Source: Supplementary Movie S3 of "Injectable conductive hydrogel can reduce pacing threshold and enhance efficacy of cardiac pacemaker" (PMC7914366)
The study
The authors make a hydrogel, PAMB-G (poly-3-amino-4-methoxybenzoic acid linked to gelatin), inject it into rat heart muscle where a pacing electrode sits, and test what it does to electrical stimulation of the heart. Electrode-only and gelatin-injected hearts are the controls.

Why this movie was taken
It is the PAMB-G case of the whole-heart optical mapping. An explanted, Langendorff-perfused Sprague Dawley rat heart is loaded with the voltage-sensitive dye di-4 ANEPPS; contraction is blocked with 2,3-butanedione monoxime. 20 µL of PAMB-G was injected at the ventricular apex and the cathode inserted there; stimulation is 0.5 V, 6 Hz, 4 ms pulses. One pseudo-colour panel, with a colour bar from about -3 to 3; its quantity and units are not stated (possibly signal phase). Flat green at the edges appears to be outside the mapped heart. The words "Electrode" and "APEX" and the black arrows are fixed overlays added by the authors, not signal. Frame interval and spatial scale are not given.

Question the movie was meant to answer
With this stimulation, where does electrical activation arise on the heart surface, and how does it spread, if at all?

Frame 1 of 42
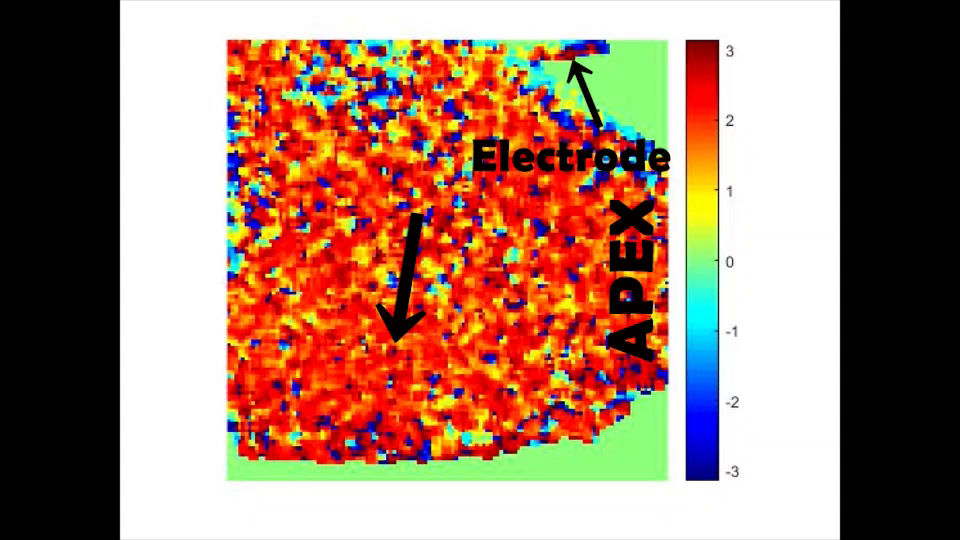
The ventricular wall is a sheet of myocytes joined end to end by gap junctions. In a healthy heart, a depolarised patch opens sodium channels and passes current to its neighbours, so excitation travels as a front and each region then repolarises. Di-4 ANEPPS in the myocyte membranes reports voltage, while butanedione monoxime blocks contraction so that motion does not mimic it. Here a cathode in the apex, surrounded by PAMB-G, delivers weak 0.5 V pulses at 6 Hz, slightly faster than a typical isolated rat heart beats on its own. The test is whether those pulses excite enough muscle around the electrode to launch a wave, probably helped if the conductive gel carries current into more tissue.

At this moment most of the mapped ventricle shares one broad state, with values around 2 to 3, and no continuous front crosses it. The muscle beside the electrode and along the neighbouring margin is more mixed, with many values near or below zero. That could be early local activation, or just weak signal at the tissue edge. If the scale is phase, +3 and −3 are neighbouring states, so scattered extreme negatives may be noise. One frame cannot tell whether the shared state is rest or recovery, or whether pacing has captured.

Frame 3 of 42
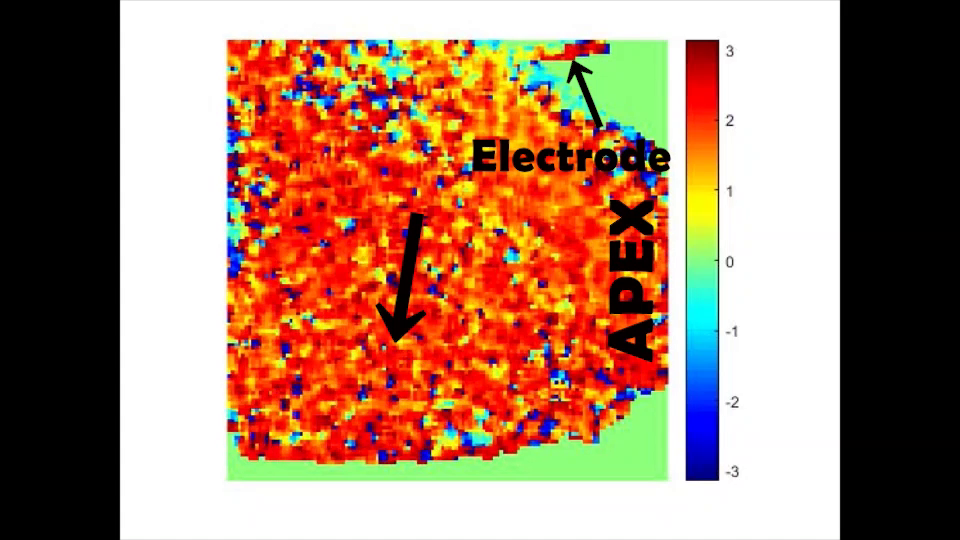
The muscle beside the electrode is starting to leave the state it shared with the rest of the ventricle, as expected if the pulse is bringing the nearest myocytes to threshold first. In the adjoining wall the typical value slides from about 2.1–2.4 to 1.7–2.0, and neighbouring points agree better, while the central and more distant wall stays near 2.2. The change builds steadily rather than flickering.

Scattered extreme negatives also thin out over much of the ventricle. Nearly all that jump cross from −3 to +3 and almost none jump back, as a falling phase would, so the whole wall probably drifts the same way with the electrode region ahead. The mixed tissue edge at the electrode leads too, falling from about 1.9 to 1.4, so it probably contains early muscle as well as weak signal.

This early lead suggests local capture, but the patch has no sharp front yet. Passive polarisation around the cathode, or a recovery gradient from the previous beat, could look similar. A front moving well beyond the electrode would favour capture.

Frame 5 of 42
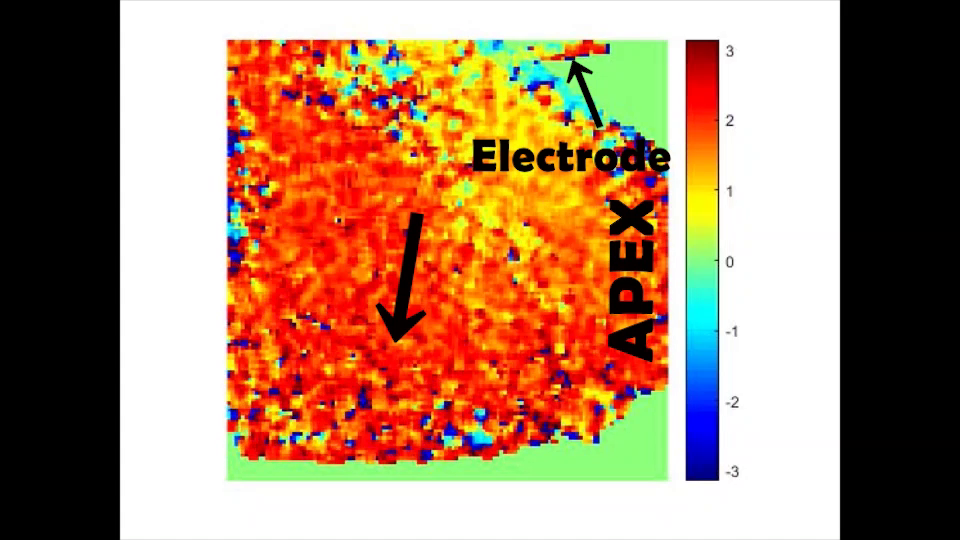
The muscle nearest the electrode is pulling further ahead of the rest of the ventricle, and its lead now reaches well into the wall, as expected if myocytes there excite first and pass current to their neighbours through gap junctions. The adjoining wall falls to about 1.2–1.5 and the tissue edge at the electrode to about 0.8 or below. The leading region has advanced toward mid-wall and the apical part of the wall, while the central wall and the opposite margin stay near 2.1–2.3.

The central wall has lost its extreme negatives, while the margin farthest from the electrode keeps some. If the scale is phase, the central wall has moved clear of the +3/−3 wrap and the far margin lags, giving an ordered delay with distance from the electrode.

Passive polarisation, which in heart muscle usually fades within a millimetre or two, now seems less likely to explain the whole patch. The gradient is still broad rather than a sharp front, so a recovery gradient from the previous beat remains possible.

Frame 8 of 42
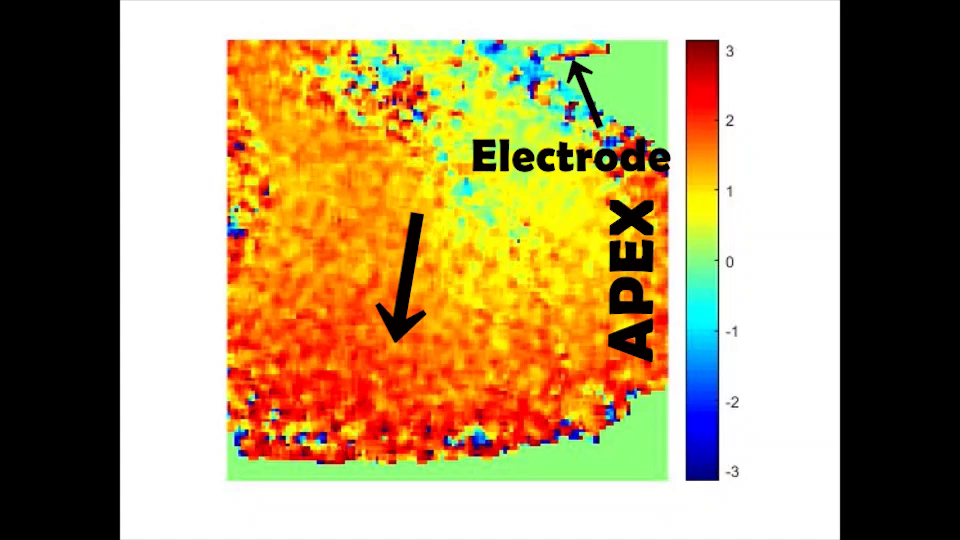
The whole mapped ventricle is now moving through the same sequence, with the muscle beside the electrode in the lead and the opposite margin last. This order fits excitation passing from the electrode region through coupled myocytes. The near patch falls to about 0.5–1, the central wall from about 2 to 1.4, and the opposite margin settles near 2 as most of its extreme negatives clear, apart from the edge. The wall toward the base also moves ahead of that margin, so the delay runs mainly across the ventricle, along the authors' arrow.

The shift is gradual and its gradient is kept. If this is phase, a smooth slope can encode a travelling delay, so the missing sharp front does not argue against propagation. The tissue edge at the electrode is furthest along, averaging near 0, with part of it deepening from about −1 toward −2. It probably holds the earliest muscle, though its points still disagree enough that weak signal must contribute. Ordered recovery from an earlier beat would look similar, so capture remains unproven.

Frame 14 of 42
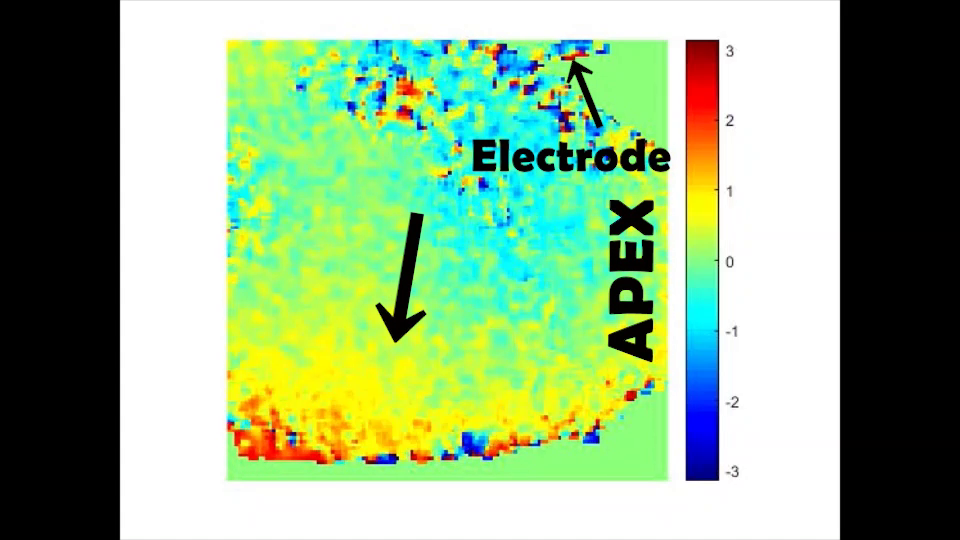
The ventricular wall keeps its electrode-first order through this interval, with each region reaching the state its neighbour nearer the electrode held earlier. The near patch falls from about 0.8 to −0.5, the central wall from about 1.4 to near 0, and most of the opposite margin from about 2 to 0.7. The level of 1 has thus crossed nearly the whole ventricle, reaching the opposite wall about 5–6 frames after the muscle near the electrode. A lasting local polarisation around the cathode would not travel like this, so coupled myocytes passing excitation on is the better reading.

Regions fall at similar, rapid rates with neighbouring points closely agreed, which suits an upstroke sweeping through better than slow recovery, but the scale does not say so directly. The near patch already slows as it passes about −0.5.

Muscle at the basal end of the far margin still holds near 1.7, so it is the latest, or its signal is poor.

A spontaneous rhythm could also spread in order. However, in the study's electrode-only and gelatin hearts, where the authors report an unchanged autonomous rhythm, the sequence runs from base toward the apex. The reversed direction here favours pacing, though pulse-by-pulse capture is still unproven.

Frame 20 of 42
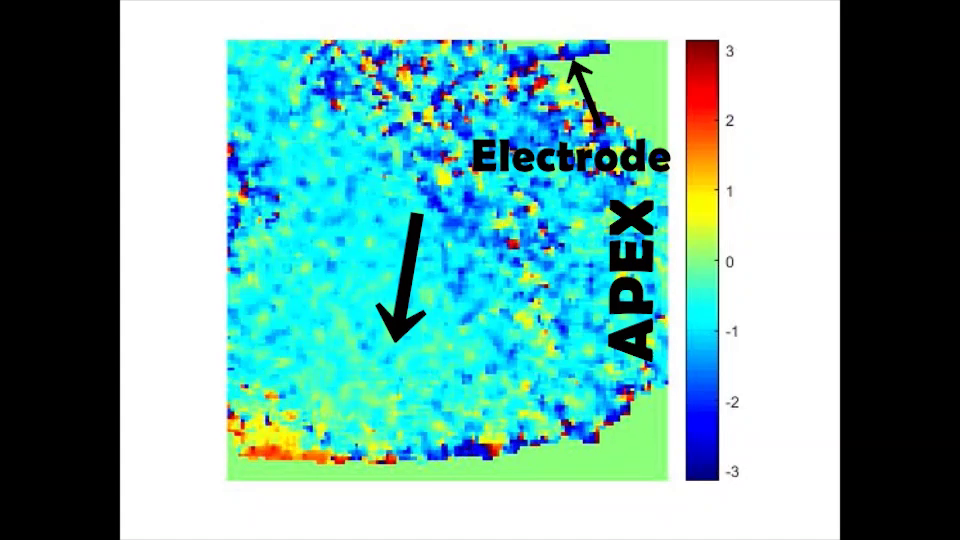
The ventricular wall is completing the electrode-first sequence and then abruptly slowing, region by region. Each part falls fast until about −0.6 and then eases to roughly a third of that pace or less: muscle near the electrode first, the central wall around frame 17, the opposite margin only near frame 20. The central wall goes from near 0 to about −0.9, most of the opposite margin from 0.7 to −0.6, and the electrode-side wall sits near −1 with patches at −1.5 to −2. Because the leaders slow first, the spread of values across the wall shrinks by about half.

A fast leg followed by a slow one is what a ventricular action potential would give: probably the upstroke passing outward from the electrode, then the start of recovery in the same order.

The electrode-side muscle also becomes more mixed, with extreme values of both signs spreading toward the apex. If the scale is phase, some leading points may be nearing the −3/+3 wrap. Points near +1 are not explained by wrapping alone, so weak or uneven signal contributes. The scatter shows no organised rotation to suggest re-entry.

The basal end of the far margin still holds about 1, lagging its neighbours sharply, through late activation or poor signal.

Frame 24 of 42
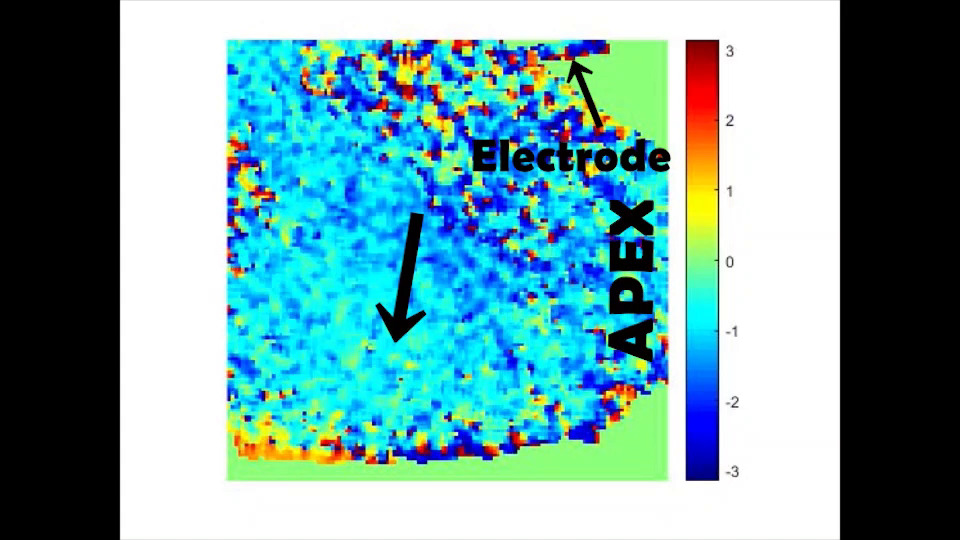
The ventricular wall is now in the slow part of its cycle, still with the electrode-side half ahead of the opposite margin. The central wall slips from about −0.9 to −1.2, the opposite margin settles near −0.9, and a band of −1.5 to −2 widens from the electrode side into mid-wall. The opposite wall still trails by several frames, so nothing suggests a second source taking over.

This slow leg follows directly on the fast one, so it probably records repolarisation rather than rest. In other isolated Sprague Dawley hearts the ventricular action potential takes about 42 ms to repolarise by 90% [PMC4848716], far longer than the upstroke. The frame interval is not given, so that match cannot be checked here.

Muscle beside the electrode breaks up further into neighbouring points near −3 and +2 to +3, as expected if some of it is crossing the phase wrap. Intermediate positive values remain, so noise contributes too.

Toward the apex, several points that held near +1 have fallen to join their neighbours, suggesting lag or noise rather than separate activity. The basal end of the far margin barely moves, at about 0.8. No new wavefront has emerged from the electrode yet.

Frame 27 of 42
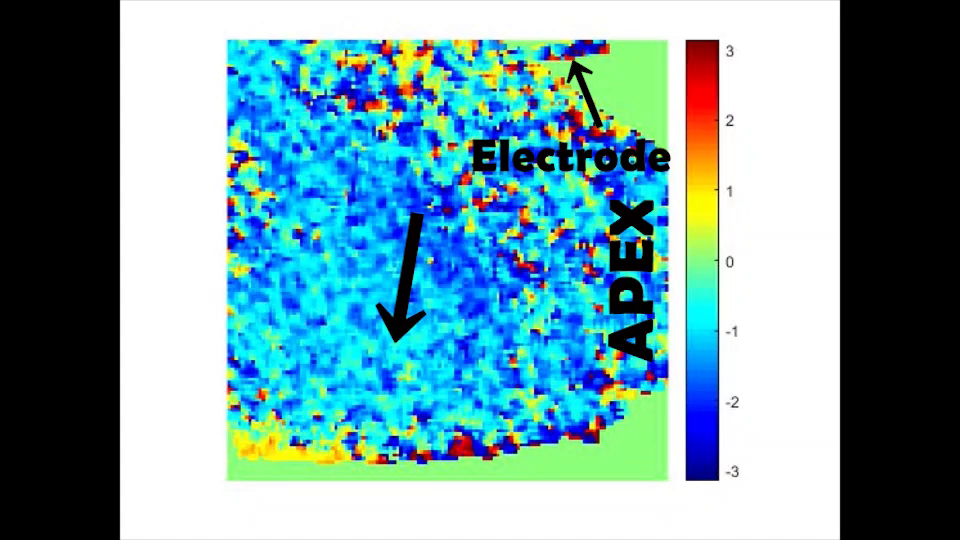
The ventricular wall continues its slow recovery, but the muscle furthest along is now the central wall between the authors' arrow and the apex, not the muscle beside the electrode. That part of the wall deepens to about −1.5, and to −2 by the arrow's tail, while the opposite margin slips to about −1.1. Electrode-side muscle instead holds near −1.2 or returns to about −0.8, and its neighbouring points disagree.

True phase should not run backward, and coupled myocytes recovering together would not reverse so patchily. Weak signal close to the electrode, perhaps where the gel or the insertion disturbed the muscle, probably scrambles the order there. The electrode-to-opposite-margin delay survives mainly through the better-agreed central wall.

Between the electrode and the apex, several small clusters that were near −3 now read +2 to +3, with little in between. Such jumps are nearly all in one direction, which strengthens the phase reading and suggests that some points are passing the end of the cycle.

The basal end of the far margin eases to about 0.5, still late. The wrapped clusters are scattered and have not joined into a front, so no new paced wave is visible yet.

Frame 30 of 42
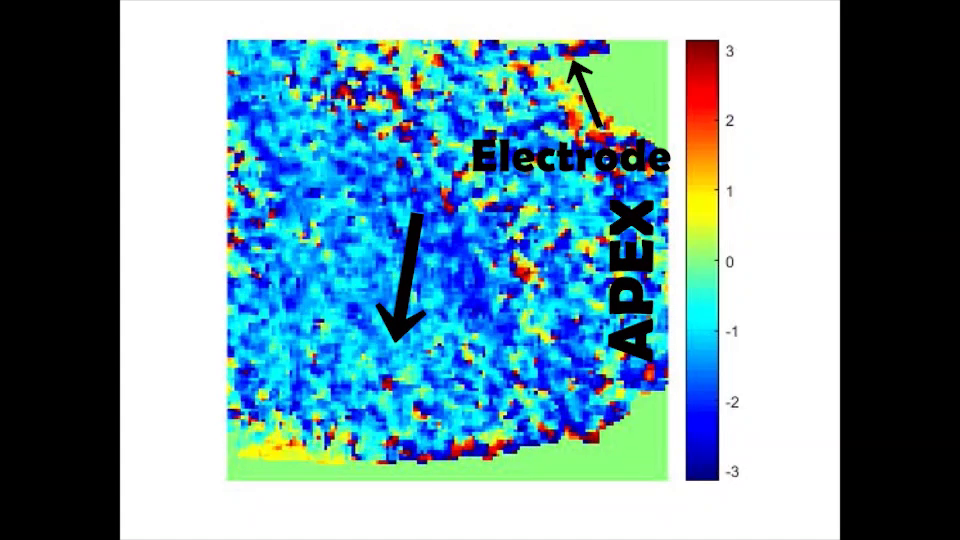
The ventricular wall is still easing through the slow part of its cycle, probably finishing repolarisation. The deepest part of the central wall, on its apical side, reaches about −1.7, and about −2 by the arrow's tail. The opposite margin is near −1.2 to −1.4 and gains scattered points near −2 to −3. The electrode-first gradient is therefore weaker and patchier, with the central wall rather than the electrode muscle furthest along.

Some muscle at the tissue edge beside the electrode slides from about +3 to +2 or +1.5, and a cluster between mid-wall and the apex does much the same. Continued falling after the −3/+3 jump is what phase would do, so these patches behave like muscle entering the next cycle. Yet parts of the opposite edge have also wrapped, so wrapping alone does not mark the electrode as the source; weak edge signal could do this too.

Much of the electrode-side muscle between these patches stays near −1 to −1.5, and no connected front leaves the electrode. A new paced wave, and thus beat-by-beat capture, is still not shown.

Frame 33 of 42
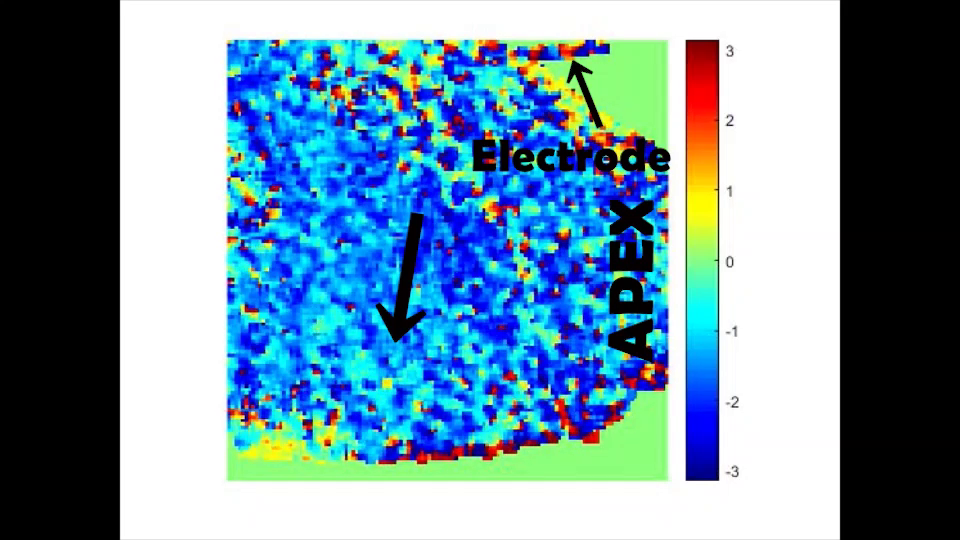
The ventricular wall is moving further toward the end of its cycle. The apical side of the central wall deepens from about −1.7 to −2, and values near −2 become commoner toward the electrode. The basal wall and the opposite side lag at about −1.5, and the muscle along the apical edge lags most, at about −1.4. A weak order away from the electrode side survives, but it is not apex-first: the central wall leads.

Near the electrode, more points at about −3 jump to +2 to +3, while muscle along the adjoining edge continues down from about +2 to near +1. Both are what phase would do across the wrap. However, the thin outer edge of the opposite margin also turns more uniformly to +2 to +3, ahead of the muscle just inside it. Muscle at two opposite edges is unlikely to finish first for the same reason, so edge signal cannot be trusted for activation order.

The wrapped points remain islands among lagging muscle, so no connected new wave has left the electrode.

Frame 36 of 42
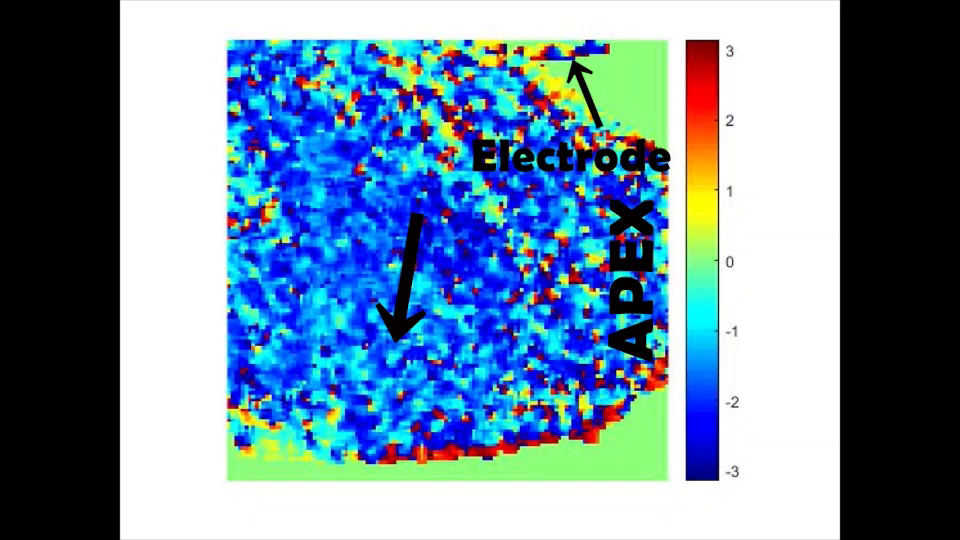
The central and apical ventricular wall is now nearing the end of its cycle over a wide area, probably as its myocytes finish repolarising. The central wall reaches about −2 to −2.2, the wall near the electrode about −1.8 to −1.9, and the basal wall and opposite side follow at about −1.7. Between the central wall and the apex, more points at about −3 jump to +2 to +3, while a cluster between the electrode and mid-wall that had already wrapped continues down from about +2 toward +0.5. Both steps fit advancing phase.

These jumps do not mark an early apical site. They occupy only about a twentieth of the apical wall, and the muscle along the apical edge still averages only −1.65, behind the central wall. They are better read as scatter around muscle that is close to the wrap.

Streaks on the apical part of the opposite margin also fall from about +2.5 to +1.5, ahead of nearby wall. They change too coherently to be pure flicker, but edge signal or another early site could explain them. The wrapped points remain disconnected, so no new front, and no beat-by-beat capture, is yet shown.

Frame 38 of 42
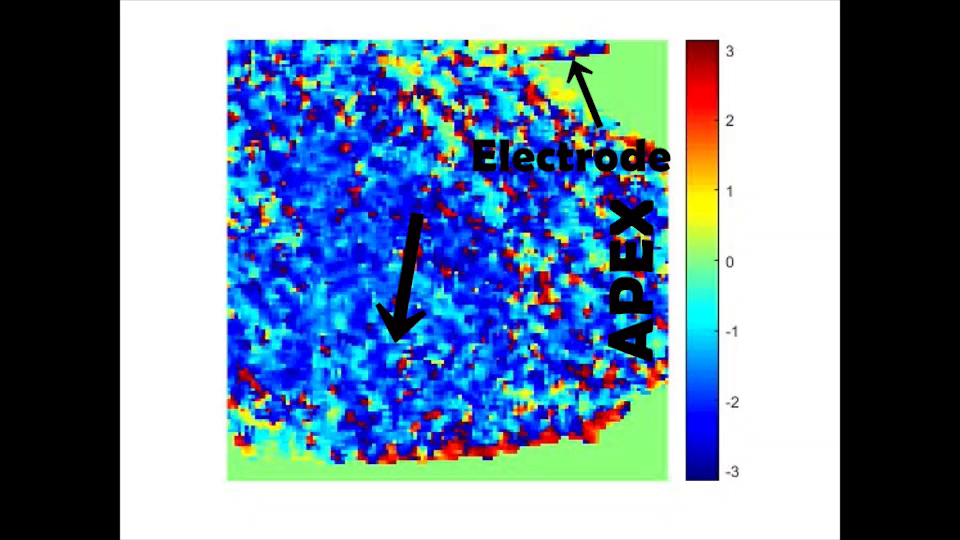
The central ventricular wall is now starting to reach the end of its cycle. It averages about −2.1, and isolated points alongside the authors' arrow and toward the base jump from about −3 to +2 to +3. The wall near the electrode and the opposite wall have caught up to about −2 or just short of it, and the basal wall to −1.9. The delay that marked the fast sweep away from the electrode has therefore almost gone: the regions now end their cycle nearly together. Since they were excited in sequence, this may mean that muscle activated later also recovers faster, though noisy phase late in the cycle could blur a remaining delay.

Between the electrode and mid-wall, the cluster that had already wrapped slides from near 0 to about −0.5 to −1. It would then be most of a cycle ahead of muscle beside it, and it has fallen faster than the main wave did. Coupled myocytes are unlikely to differ that much, so phase drawn from weak late-cycle voltage probably explains part of this.

The wrapped points are more numerous but still form no connected front, so a second paced wave remains unproven.

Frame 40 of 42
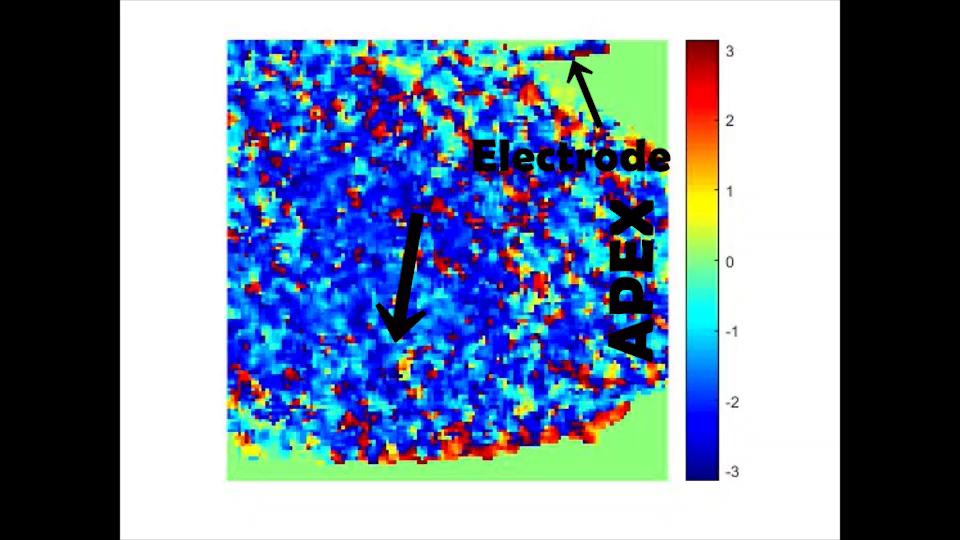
More muscle on the electrode side of the ventricular wall is now crossing the end of its cycle, while the central wall is close behind. Between the electrode and the basal wall, points near −3 jump to +2 to +3. Clusters there and around the tail of the authors' arrow grow in place across successive frames, and most wrapped points stay positive for at least two frames, so they are more than flicker. The wall itself no longer shows an electrode-first order: muscle near the electrode and the central wall average about −2.2, and the opposite and basal walls −2.0 to −2.2. The crossings are commoner on the electrode side, but signal is also most mixed there.

If this is phase, the wall is approaching the +2 to +3 state it shared in the first frame, and the central wall has covered about 70% of one cycle. The recording can show one electrode-first sequence, but hardly whether each pulse captures. The wrapped clusters probably reflect uneven timing plus weak signal as the voltage returns toward rest; they have not joined into a new front.

